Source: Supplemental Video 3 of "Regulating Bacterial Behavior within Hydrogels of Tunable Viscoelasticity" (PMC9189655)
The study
The authors embed single E. coli at low density in 30% w/v Pluronic F127 hydrogels whose mechanical properties are tuned by mixing plain Pluronic (reversible, physical links between micelles) with its diacrylate form (permanent covalent links after a UV exposure), and follow the bacteria inside. Gels are named DA 0 to DA 100 by their percentage of diacrylate.

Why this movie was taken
It is one of five matching movies, one per gel composition; by its number this is DA 50, the middle composition (no gel label appears in the frames). The bacteria are an endotoxin-free E. coli strain (ClearColi BL21(DE3) carrying pUC19), in LB medium in a microchannel at 37 °C without medium exchange. Single-panel bright-field view with no fluorescent marker, taken near mid-length and mid-height of the channel. Frames are 15 min apart; the printed clock (hours:minutes) runs from 00:30 to 08:45. Scale bar 10 µm.

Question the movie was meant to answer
What happens over time to individual bacteria held in this gel, in their size, shape and arrangement?

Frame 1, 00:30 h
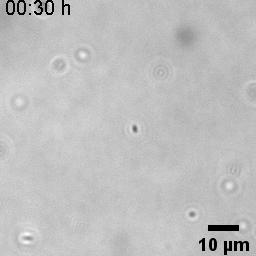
Single E. coli cells sit trapped in a Pluronic gel, each about to test whether it can grow against the material around it. A rod-shaped E. coli normally elongates by inserting new wall along its sides at near-constant width, then divides at mid-cell; turgor pressure keeps the wall stretched as enzymes remodel it. In liquid the daughters drift apart, but here every added volume must displace the gel. Plain Pluronic micelles can rearrange and yield, whereas diacrylate links store elastic stress and push back, so this presumably half-and-half network should allow some flow while still confining the progeny. ClearColi also carries a stripped-down lipid A in its outer membrane, which may make its envelope and division less robust than in ordinary strains.

At 00:30 the population is still in its starting state: about ten isolated bodies, mostly well separated, with no colonies. The sharpest cells, one near the centre and one at the lower left, are compact, roughly 2–4 µm long, consistent with single bacteria, some probably seen partly end-on. The ringed or blurred spots are probably cells above or below the focal plane, so their apparent size says little about growth. One frame cannot show which cells are viable, or whether they have begun elongating.

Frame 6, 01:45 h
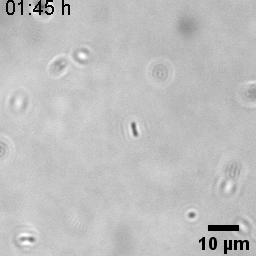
The trapped cells are alive and growing, adding length along one axis while the gel holds them in place. The central bacterium goes from about 2.6 µm to 4.9 µm with no measurable change in width, as expected if new wall is inserted along its sides. It lengthens from the first interval, by about 11% in the first 15 minutes and about 17% per 15 minutes by the end, and it extends at both ends without shifting or turning much, so its tips must be displacing gel. The lower-left cell lengthens too and now has a paler waist, suggesting mid-cell constriction or two daughters still end to end; separation is not resolved. Several out-of-focus cells also stretch from round to oval, each along its own direction.

Near-doubling in about 75 minutes is slow compared with ordinary E. coli in LB, but recovery from lag after encapsulation, ClearColi's own growth rate and gel resistance could each contribute; in related Pluronic gels another E. coli strain also shows a longer lag and slower growth than in liquid (PMC12152833). The compact cell at lower right widens only slightly, to about 2.2 µm, but grows clearly darker. It is therefore probably not dormant but standing nearly end-on and growing along the viewing axis.

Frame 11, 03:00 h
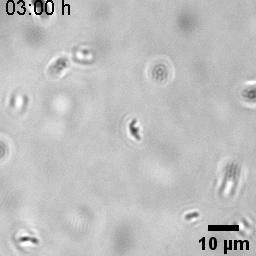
The central lineage has switched from elongating straight to buckling, the first sign that the gel is steering the arrangement of cells. The rod reaches about 7 µm by 02:15, already gently bowed. By 02:30 it is kinked, and by 03:00 its middle is thicker with a side projection, yet its end-to-end span is still about 7 µm. Growth therefore continues while axial advance nearly stops. Probably the cell has divided and the daughters, still pressed end to end, push against gel at both tips; compression tips the weak septal junctions sideways, so cells begin to lie alongside each other. In a liquid-crystal fluid, E. coli held end to end also form chains that buckle in sharp local arcs (PMC13506060). A single bent filament is less likely given the abrupt kinks, but the septa are not resolved.

The lower-left cell reaches about 6 µm and bends near its earlier waist, supporting the two-daughter reading. The compact lower-right cell lengthens from about 2.6 to 4.5 µm after 02:15. Its fastest step, between 02:30 and 02:45, outpaces anything the central rod showed, so it is probably tipping into the focal plane as well as growing. Several lineages deeper in or above the plane, undetectable at the start, now appear as faint blurred spots as their growing mass scatters more light.

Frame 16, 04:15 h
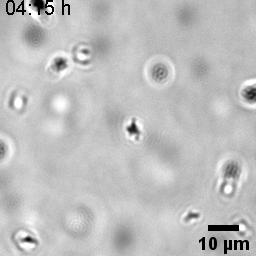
The lineages are turning from chains into compact clusters, because their cells keep multiplying while the gel keeps them together. The central one pushes out a second side projection opposite the first by about 03:30, and its middle then fills in and darkens until 04:15. Its long axis stays near 7–7.5 µm while its width reaches roughly 4.5 µm. Its outline stops spreading at about 03:45, although the cluster goes on darkening, so the later additions are probably packing or stacking in depth. Several protruding tips make a lone bent filament unlikely; this is probably a handful of rods, though individual septa remain unresolved.

The lower-right lineage now buckles too, about an hour after the central one: its rod is bent by 03:30 and kinked by 04:15, at only about 5 µm. Buckling therefore seems to follow each lineage's own growth and division rather than a change in the whole gel. Yet the lower-left and lower-right outlines stop spreading between about 03:15 and 03:30, close to the central one. The lower-left lineage thickens and darkens at its middle, and several out-of-focus elongated bodies become rounder and darker, consistent with similar folding. About ten lineages away from the focal plane that could not be seen at the start are now plain, so growth is widespread. The focused clusters stay in place, so growth is probably deforming gel locally.

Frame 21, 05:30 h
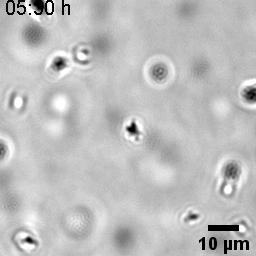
Growth is slowing, and the lineages are now filling in rather than spreading. The central cluster keeps its roughly 7 µm long axis and an almost unchanged projected area over 75 minutes, but its body becomes much darker. Its upper arm becomes shorter and stouter as the notches beside it fill, probably because the last divisions or small shifts pack rods side by side and in depth. The lower-right lineage stays about 5 µm long, but its kink thickens into a small clump with a side bump. The lower-left one keeps its length while its middle darkens. Several well-visible out-of-focus clusters hold their positions and gain roughly 20% in contrast, where the previous 75 minutes had brought 70–100%. Bodies on both sides of focus strengthen, so a focus drift does not explain it; the likeliest reading is slower addition of cell mass, although denser packing or denser cytoplasm would also raise contrast.

Elastic stress stored in the deformed gel could be resisting further spread. Yet lineages of different size and orientation slow together, which hints at a shared limit such as oxygen or nutrient depletion in the unexchanged medium. Growth has slowed, not stopped.

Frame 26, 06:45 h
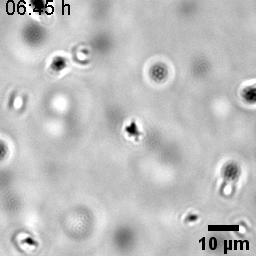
The lineages have stopped spreading and now change mainly by slowly gaining density, as expected of a population approaching stationary phase while locked in the gel. Over 75 minutes the central cluster gains no length; its upper arm becomes slightly blunter and its lobed outline stays, while its total darkness rises by about a tenth. The lower-left lineage keeps its size and position. Several of the clearest out-of-focus clusters stay put and gain a further 11–16% in contrast, less than in the previous interval, so their growth is probably tailing off rather than finished.

The lower-right lineage changes most in shape: its side bump sinks into the body, leaving a smoother clump slightly under 5 µm long. Its rods are probably settling side by side or tilting in depth, a rearrangement that needs little new mass.

The lineages slow together despite different sizes, which strengthens the case for a shared limit such as oxygen, nutrients or waste. Gel stress alone should slow each one according to its own expansion, though it may still contribute. The clusters neither spring open nor disperse, so the gel still confines them. Bright field cannot show whether the cells remain metabolically active.

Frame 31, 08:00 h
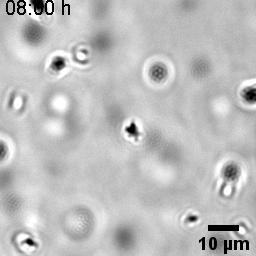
The lineages are now almost static, in line with a population that is all but non-growing and that the gel holds in the arrangement it reached while growing. Over these 75 minutes the central cluster keeps the same lobes, with a long axis near 6.5 µm because its faint upper arm has drawn in slightly, and the lower-left cluster stays in place at the same size. Several of the clearest out-of-focus clusters gain only about 1–7% in contrast, with a few of the faintest still strengthening more. The lower-right clump looks only marginally smoother, too little to separate from a small focus change.

Growth does not resume, which adds something about the gel. If its reversible micelle contacts were slowly relaxing stress around cells that were still pushing, the clusters should creep outward, and none does. Either the covalent links hold a lasting elastic load, or the cells have stopped pushing, probably for lack of oxygen or nutrients; the movie cannot separate these. The clusters neither fade nor shrink much, so widespread lysis is unlikely, but viability is not shown.

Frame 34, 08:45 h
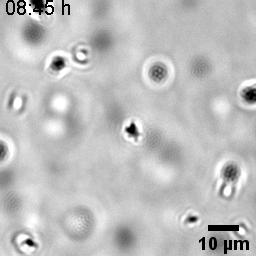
The lineages remain arrested, with almost no visible growth or rearrangement over the last 45 minutes. The central cluster keeps its lobes and its roughly 6.5 µm long axis, the lower-right clump stays slightly under 5 µm, and the lower-left and clearest out-of-focus clusters hold their size and place, with contrast nearly level. No focused cell escapes and no focused cluster turns, so the gel still grips each lineage where its founder was trapped.

Across the movie, single rods elongated, buckled, probably as dividing daughters pushed end to end against the gel, and folded into compact, irregular clusters. The three focused lineages stopped spreading within about half an hour of one another, between 03:15 and 03:45, and then darkened ever more slowly for several hours, probably filling in and stacking in depth. The gel therefore allowed a limited number of divisions and shaped how the progeny packed. What ended growth is still open: the near-simultaneous slowdown favours shared depletion of oxygen or nutrients, with stored elastic stress possibly contributing. Supplying fresh medium would help separate the two.

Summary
E. coli* grows by adding wall along its sides and dividing at mid-cell, so in a gel each new increment must displace surrounding material. At 00:30 the field holds mostly well-separated single bacteria. The central one lengthens from about 2.6 µm to 4.9 µm by 01:45 and 7 µm by 02:15, at constant width until it bows, then kinks by 02:30. Its span then stalls while side projections appear at 03:00 and 03:30, and by 04:15 it is a compact cluster about 4.5 µm wide. The likeliest cause is division with daughters held end to end: their continued growth under axial compression folds the chain at its weak junctions. The lower-right lineage buckles about an hour later, after probably growing end-on and tipping into view, and the lower-left one bends by 03:00 and thickens afterward. All three outlines stop spreading between about 03:15 and 03:45, but the clusters keep darkening, and many out-of-focus lineages emerge and strengthen. In several of the clearest of these, contrast rises 1.7–2 fold from 03:00 to 04:15, then by about 22%, 11–16%, and 1–7% in successive 75-minute intervals, and is nearly level by 08:45. The gel thus keeps sibling cells together, while exhausted oxygen or nutrients, gel stress, or both end growth.

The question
In this gel, individual bacteria become small, separate, immobile clusters, probably clonal because each arises where one founder sat. Their shape goes from straight rod (central cell by 01:45, lower-right at 03:00) to kinked chain (central and lower-left at 03:00) to lobed or smooth clump (05:30 onward). In-plane spans end at about 4.5–6.5 µm. The movie answers clearly for overall size and shape in the three sharpest lineages, but only partly for arrangement: septa, cell counts and depth are unresolved, and most other lineages are out of focus. The companion movies support a role for gel mechanics in shape: the central lineage stays a straight or smoothly bowed single file until about 15 µm in DA 0 and 11–12 µm in DA 25, against 7 µm here and 5–6 µm in DA 75 and DA 100. DA 0 remains a jointed chain, whereas DA 75 and DA 100 become compact clumps. This is one lineage per gel, but it agrees with other reports that more covalent cross-linking makes *E. coli* colonies smaller and rounder (PMC12152833).

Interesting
1. Lineages of different sizes stop spreading together, and the DA 0 chain, in a gel without covalent links, also slows abruptly at about 03:45–04:00, from roughly 20% to a few percent extra length per 15 minutes. This suggests a shared limit such as oxygen or nutrients sets when growth slows, while the gel sets the shape; moderately sure, since inoculum and depth may differ. Supply fresh, aerated medium after 04:00 and see whether growth resumes.

2. The three focused clusters draw in slightly between 05:30 and 08:45 (central about 6.8 to 6.4 µm, lower-right 5.2 to 4.7 µm, lower-left 5.7 to 5.4 µm) while they darken. Elastic gel recoil, stationary-phase cell shortening or tilting in depth could explain it; low confidence, since focus changes look similar. Image labelled membranes in 3D, then soften the gel and watch for re-expansion.

3. One strongly defocused body near the top shifts steadily by about 10 µm over the movie while focused lineages move under about 2 µm. It could be gel slipping or flowing at another depth, a moving cluster, or debris outside the gel; very unsure. Track embedded beads through the channel height.

